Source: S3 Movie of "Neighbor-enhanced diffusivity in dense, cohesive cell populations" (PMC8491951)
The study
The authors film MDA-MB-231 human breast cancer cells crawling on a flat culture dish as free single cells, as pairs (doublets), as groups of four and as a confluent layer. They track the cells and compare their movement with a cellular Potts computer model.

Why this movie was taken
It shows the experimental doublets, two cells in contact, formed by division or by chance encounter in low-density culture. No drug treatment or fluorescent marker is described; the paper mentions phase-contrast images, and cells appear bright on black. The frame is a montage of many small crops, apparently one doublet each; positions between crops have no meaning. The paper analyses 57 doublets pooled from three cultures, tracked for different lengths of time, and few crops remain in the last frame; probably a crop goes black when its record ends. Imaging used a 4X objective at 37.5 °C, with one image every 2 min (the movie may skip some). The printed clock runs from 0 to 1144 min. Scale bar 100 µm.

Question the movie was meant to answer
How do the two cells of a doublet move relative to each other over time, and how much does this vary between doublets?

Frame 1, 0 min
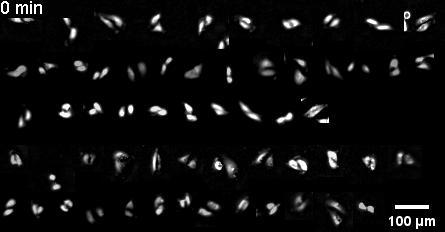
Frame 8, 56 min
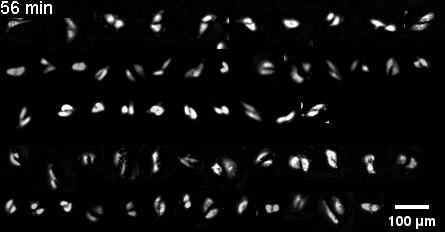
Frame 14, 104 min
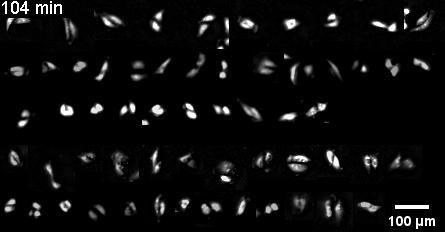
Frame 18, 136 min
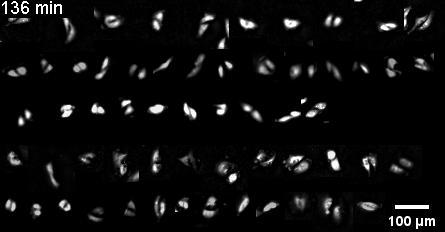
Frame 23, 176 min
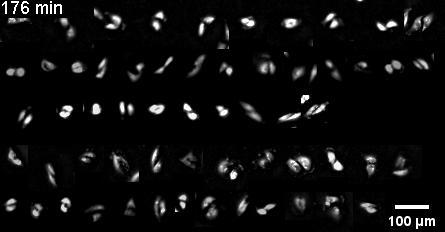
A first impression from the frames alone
Some doublets keep one long axis for many hours while their cells slide, swap or circle inside it. The frames show these pairs changing between end-to-end, overlapping and stacked arrangements while the long axis of the whole doublet stays near its starting tilt: about 19 h in the compact bright pair, about 14 h in the third-row pair and about 18 h, with a brief V shape near 424-432 min, in the second-row pair. The notes recorded a fixed outline only for the compact pair after 808 min; it seems to hold for nearly the whole record. Locked axes differ between crops, which argues against one dish-wide groove or optical bias if crops were not rotated. Inference: the pair may follow a local track, such as matrix and adhesion footprints it laid down itself, or share a long-lived adhesion or cytoskeletal axis that outlasts each cell's polarity. Doublets may therefore divide into axis-locked shuttlers and free circlers instead of forming one continuum.

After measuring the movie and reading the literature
Cell pairs circle inside a fixed long outline
In 24 of 59 filmed pairs of breast cancer cells the pair's overall outline kept nearly the same direction for the whole record, and in 14 of those 24 the two cells made at least one and a half turns round each other inside it.

The cause of what follows is untested: nothing in these movies shows matrix or adhesions, and the one indirect test of outside memory was neutral. What is seen is the geometry.

MDA-MB-231 pairs circle each other. The source paper shows this and notes two stretches per turn. It does not say whether the stretch always points the same way in the dish. In some pairs it does.

I fitted the outer outline and the two cell centres separately in 59 crops. In 24 of 59 the outline axis was nearly constant (order above 0.8). In 14 of these the cells also made at least 1.5 net turns; the other ten turned less, so their fixed axis may mean only that the cells rarely changed places. The reader's compact pair shifted by 8 deg over 1336 min with 2.1 turns. The second-row pair shifted as little over 1144 min, but hardly turned before about 700 min. The third-row pair was looser (20 deg). Crop 6 is the clearest: 4.4 turns in 912 min, shift 7 deg. Its time average is a narrow ellipse with a dark centre. Free circlers give a round ring and an outline that turns with the cells (crops 7 and 48).

Axes of the two record halves differ by a median of 16 deg against 45 by chance (p = 7e-8), also in the 33 turners (p = 2e-5). Of 25 pairs selected on the first half alone, 21 kept their axis within 15 deg. Against this, among the 27 longest records the first-to-last-quarter change is not different from random (p = 0.24), and 21 of 59 pairs show no lock. Axes point in all directions across crops, so a dish-wide groove or optical bias is unlikely if crops were not rotated.

Outlines persist in 27 of 39 quadruplets, but I did not track cells inside. One of four validly tracked single cells kept its axis and shuttled on a line; three did not. Two simulated doublets did not lock, a weak control because they are rounder and few.

The reader's split into shuttlers and circlers is not established. Locking goes with elongation (rho 0.64). This fits internal mechanics as well as a self-laid track of the kind shown for single MDCK cells. I put the track at about 40% and internal memory at 38%. Staining matrix and re-seeding a vacated site would decide. Several supplementary figures and one reviewer response were not opened, so absence from the paper is not fully checked.

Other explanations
1. Internal memory, about 38%. Long-lived end adhesions, stress fibres or the mechanics of spindle-shaped cells hold the axis with no deposited track. For: S_out rises with mean elongation (Spearman 0.64, p = 5e-8). Against: the axis persists through several exchanges of cells. These movies cannot separate it from the leading inference.

2. Pre-existing local scratch or patchy coating, about 12%. For: fixed place. Against: no common direction and locked pairs in all five rows (4, 6, 5, 6, 3). Local defects cannot be excluded.

3. Neighbours boxing in the pair, about 6%. Some crops show cells at the edge. Dish positions are lost, so not properly testable.

4. Image or segmentation artefact, about 4%. Against: random axes between crops and round, turning outlines in free pairs by the same method.

5. Short or slowly turning records as the general cause: not supported. S_out is unrelated to duration (rho -0.11), net turns (-0.07) or turning rates (-0.03, -0.04). It may still apply to the 10 of 24 locked pairs with fewer than 1.5 net turns.

6. Two classes, 'shuttlers' and 'circlers' (the first reader's idea): not established. Two components fit atanh(S_out) better (BIC 115 vs 122) but one fits mean anisotropy better (-21.7 vs -18.5); 14 of 24 locked pairs circulate.

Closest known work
Nearest opened: PMC8257581 (passages). Single MDCK cells on printed patterns leave fibronectin/laminin footprints that confine and reverse them. Same proposed mechanism; it differs in being single cells on patterns, with the footprint actually shown.

PMC8491951 (source, opened): same pairs, rotation, two stretches per turn. What is left as new: the stretch axis is fixed in the dish in some pairs and not others, and can outlast several exchanges of the cells.

PMC7985374 (passages): MDA-MB-231 doublets in constriction channels; no rotation or axis lock in the passages read.

PMC10259515 (abstract only): cell pairs rotate 180 deg or less in zebrafish neuromasts. PMC9943890 (abstract only): T84 colonies rotate without imposed confinement; not pairs.

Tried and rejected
- Rounding test for outside memory: no difference between locked and free pairs.
- Time-shifted shape surrogate: 50 of 59 pairs pass p < 0.01, too permissive to define locking.
- Block surrogate: 2 of 24 locked pairs fail p < 0.01.
- Long records (n = 27): quarter test not significant, p = 0.24.
- Two-class test: contradictory.
- Duration, turning, drift as predictors of locking: none significant.
- Common dish direction: none.
- Single-cell track p1: invalid, followed the clock text.
- Quadruplet interior: not tracked.
- Six searches found no report of axis-locked pair rotation; limited to open-access titles and abstracts.

